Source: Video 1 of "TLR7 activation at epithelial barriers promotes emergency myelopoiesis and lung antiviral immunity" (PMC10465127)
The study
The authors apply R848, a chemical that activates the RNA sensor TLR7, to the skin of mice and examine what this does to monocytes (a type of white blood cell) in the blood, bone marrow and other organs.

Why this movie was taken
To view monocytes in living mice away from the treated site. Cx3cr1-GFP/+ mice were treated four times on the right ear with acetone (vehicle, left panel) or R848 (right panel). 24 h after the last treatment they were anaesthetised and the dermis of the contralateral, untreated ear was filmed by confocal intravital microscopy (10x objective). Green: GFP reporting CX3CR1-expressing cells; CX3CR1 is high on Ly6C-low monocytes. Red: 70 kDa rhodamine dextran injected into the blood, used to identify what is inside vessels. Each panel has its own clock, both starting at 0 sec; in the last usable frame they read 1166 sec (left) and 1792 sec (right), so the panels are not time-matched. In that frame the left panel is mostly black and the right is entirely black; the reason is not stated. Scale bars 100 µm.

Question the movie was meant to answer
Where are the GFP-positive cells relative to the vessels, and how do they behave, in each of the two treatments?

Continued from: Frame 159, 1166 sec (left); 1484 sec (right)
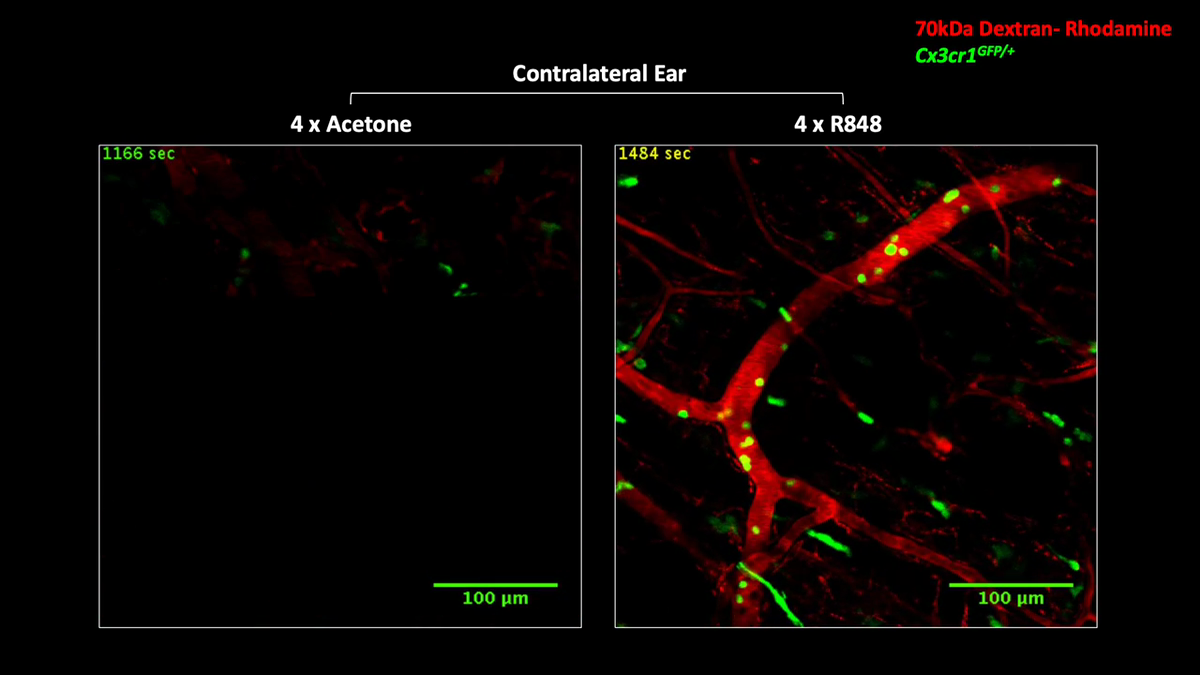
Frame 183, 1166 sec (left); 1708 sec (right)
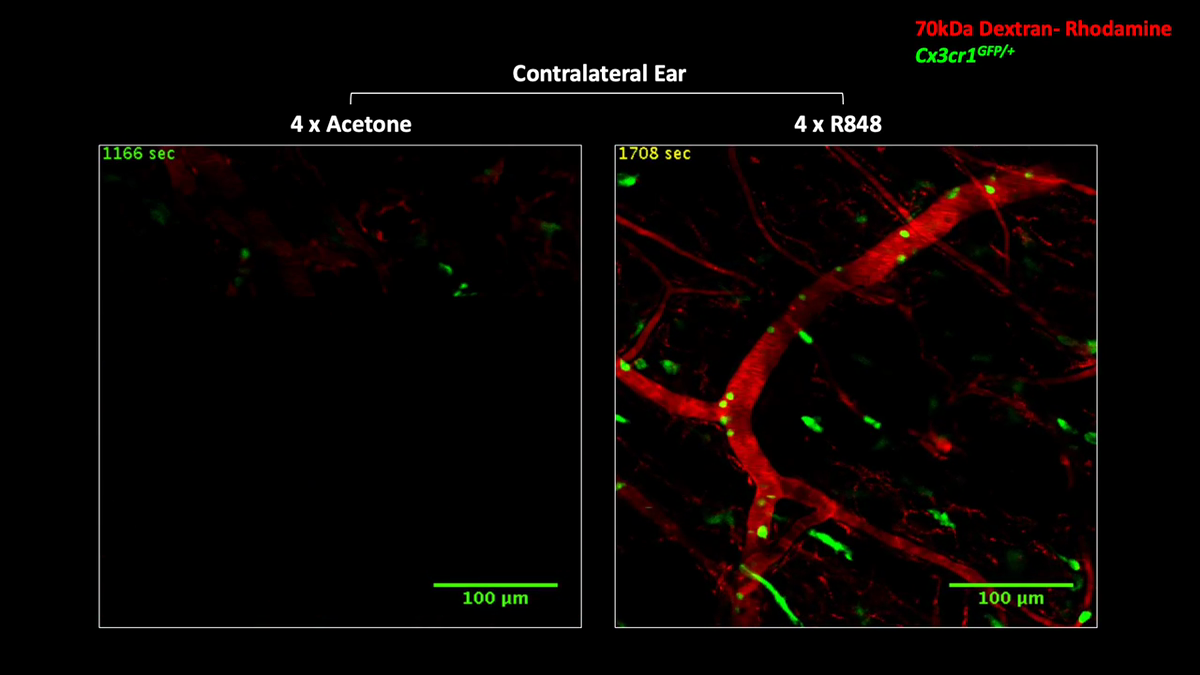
In the R848-treated mouse, the patrolling monocyte in the upper fork's side branch probably continues away from the main vessel, and loosely held cells surge and clear around it. A small, sometimes faint cell appears at regular steps up that branch, about 60 µm in 224 seconds (16 µm/min), through both heavy and sparse traffic. This supports sustained, integrin-dependent crawling. Below the lower fork, another monocyte stays within about 10 µm from 1624 to 1708 sec, so it is probably arrested or barely crawling. A clump in the upper vessel also holds its place until 1596 sec.

The passing cells crowd both forks at 1540 sec, have nearly gone there 28 seconds later, stay sparse through 1624 sec and form a new string by 1652 sec. Another lull and recovery shows that interrupted traffic recurs.

An elongated GFP-positive cell, lying over one edge of the main vessel at 1484 sec, crosses its full width and ends just outside the other edge, about 25 µm along. Its path follows a thin capillary that crosses the vessel, the route by which a similar cell arrived earlier, so it is probably in or along that capillary rather than leaving the main lumen. The dermal cell that had rested at the vessel's edge migrates about 34 µm away.

The acetone recording has ended and adds nothing.

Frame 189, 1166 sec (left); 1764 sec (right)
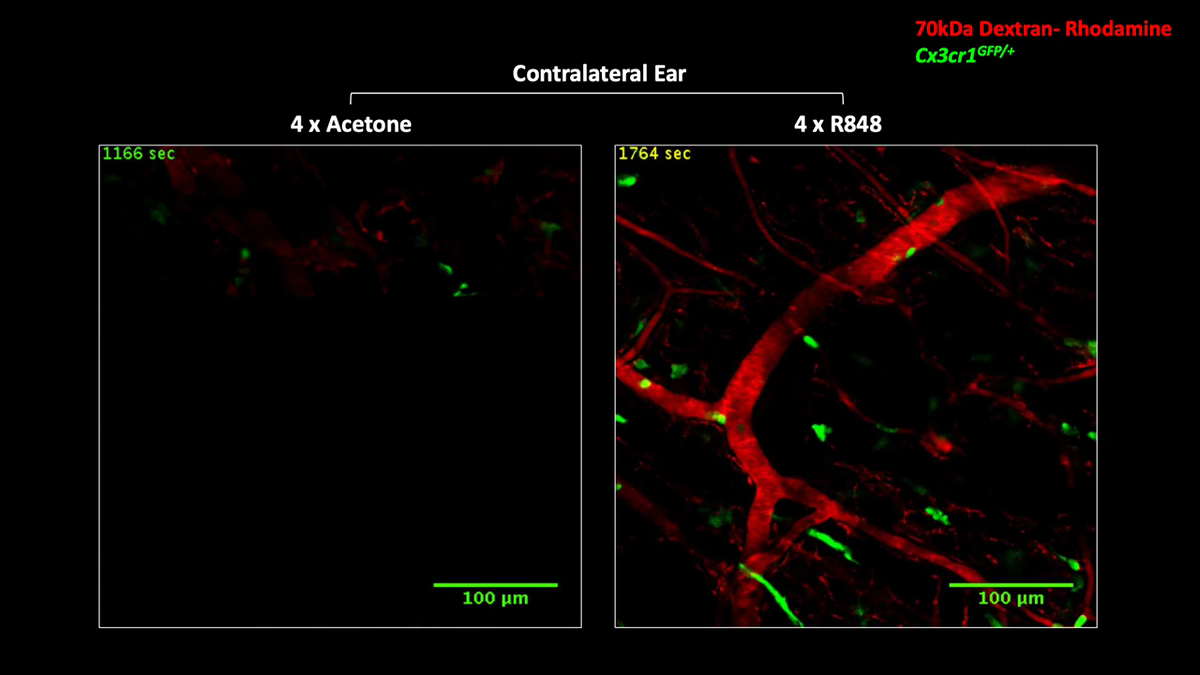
In the R848-treated mouse, the loosely held monocytes clear out again while a few better-attached ones stay, another of the recording's repeated lulls. At 1736 sec they are strung through the stretch between the forks and into both lower branches. Within 28 seconds almost all are gone, although dextran still fills the lumen. Rolling cells on short-lived bonds could leave this quickly, perhaps helped by a change in flow.

The monocyte I called arrested below the lower fork has left its place by 1736 sec, so its hold was temporary. At the upper fork, a wall-associated monocyte edges about 5 µm into the side branch in 56 seconds, as a slow crawler would, and another farther along that branch shifts only about 5 µm in 28 seconds. In the upper vessel, one or two cells also keep their positions, probably held by integrins.

The elongated cell that crossed the main vessel moves about 5 µm farther along its capillary. A nearby dermal cell advances 8–10 µm and becomes more compact, while the other cell in that capillary shifts little and dims, probably leaving the focal plane.

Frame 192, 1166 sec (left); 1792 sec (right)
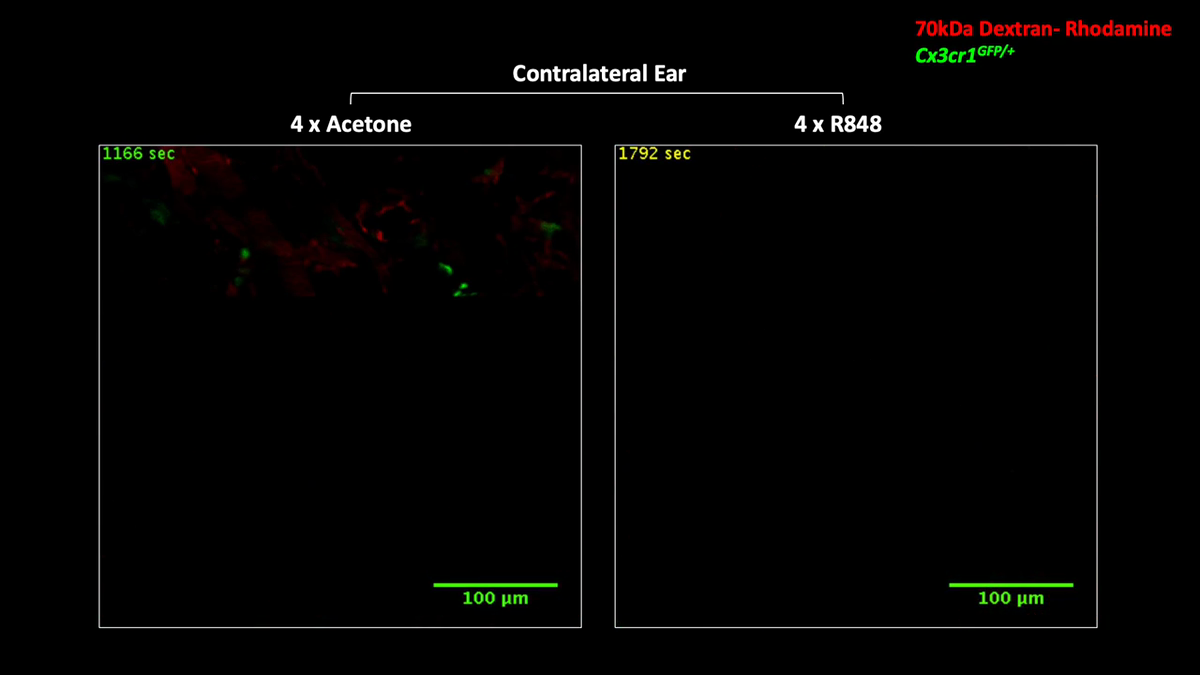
The R848-treated mouse's monocytes can no longer be followed: GFP and dextran vanish together between 1764 and 1792 sec, even from fixed dermal cells and every vessel, so recording has evidently stopped and the blank view shows neither cell loss nor halted flow. Whether traffic recovers from the last lull, as it did after the earlier ones, is unknown.

Over the half hour before this, CX3CR1-expressing cells repeatedly filled and cleared this untreated ear's main vessel, a few crawled or paused at its wall or moved through capillaries, and none was clearly seen to exit. The acetone-treated mouse's vessels carried few such cells, although two crawled in one of them. Crawling itself is known without TLR7 signalling [PMC3898614], so the difference is mainly in numbers. A body-wide rise in Ly6C-low monocytes, as reported in blood after a topical TLR7 ligand [PMC8964788], stickier endothelium or both could explain it. Rolling remains my inference, because views 28 seconds apart cannot follow the fast cells individually.

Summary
Monocytes expressing CX3CR1 travel in blood and can bind the vessel wall loosely, or firmly enough to crawl along it. In the R848-treated mouse's untreated ear, about a dozen rounded GFP-positive cells lay along the dextran-filled main vessel at 0 sec, and often about twenty soon after. Most changed position between views 28 seconds apart, probably rolling or passing through. A few crawled. One rounded the lower fork and went down its side branch (56 to about 868 sec, mostly 13–15 µm/min); another, probably a single cell, went from beyond the lower fork to the upper fork, paused there (1204–1372 sec) and entered the side branch (448–1708 sec, 6–18 µm/min while moving). The passing cells thinned around 1008–1064, 1372, 1568–1624 and 1764 sec, recovering after all but the last, so traffic fluctuated without lasting accumulation. Elongated GFP-positive cells moved along thin capillaries, and some dermal cells migrated while others stayed fixed. In the acetone-treated mouse, the main vessels held very few rounded cells through 1144 sec, but two crawled in the vessel joined by the lower branch (616–1144 sec, about 10 µm/min); one dermal cell relocated slightly. The blank final views reflect incomplete or ended recording.

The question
The movie answers partly. After acetone, GFP-positive cells lie mostly outside the main vessels, as irregular dermal cells; rounded cells or dashes in the vessels are rare, yet two crawl. After R848, many rounded cells overlap the dextran-filled lumen and travel along it (0, 700 and 1484 sec); a few pause or crawl, and such cells remain when the others clear (1372 sec). None was clearly seen to exit. The clear difference between these two fields is therefore the number of cells in the vessels, mostly passing ones, while crawling occurs in both. Behaviour of the passing cells is less certain, because fast cells cannot be tracked individually, one cell might be drawn more than once in a view, and GFP alone does not prove they are Ly6C-low monocytes. One field per treatment cannot show how general the effect is.

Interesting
1. Monocyte traffic comes in bursts and lulls (1008–1064, 1372, 1568–1624 and 1764 sec). Brief changes in flow or wall binding could cause this. I am confident of the fluctuation, not its cause. Faster imaging with tracer beads would measure flow and cell speed together.

2. Crawling and fast transit occur in the same vessels (for example the upper fork's side branch, 1456–1708 sec), so cells sharing an endothelium may differ in adhesion; the acetone crawlers suggest R848 is not needed for crawling. I am confident of crawling, less so that each long track is one cell. Faster three-dimensional tracking, Ly6C labelling and LFA-1 blockade, which detaches patrolling monocytes in other work [PMC5742122], would test it.

3. Elongated GFP-positive cells follow thin dextran-marked capillaries in the R848-treated mouse. One reached the main vessel and came to lie across it (812–924 sec), and the cell at that far edge later crossed back along the same line (1372–1708 sec); another followed a sharp capillary bend (1036–1344 sec). They are probably monocytes inside capillaries, although perivascular cells could follow the same lines. A separate dermal cell came to the vessel's edge and later left it. Three-dimensional imaging with an endothelial label, and photoconverting cells inside vessels, would distinguish these.

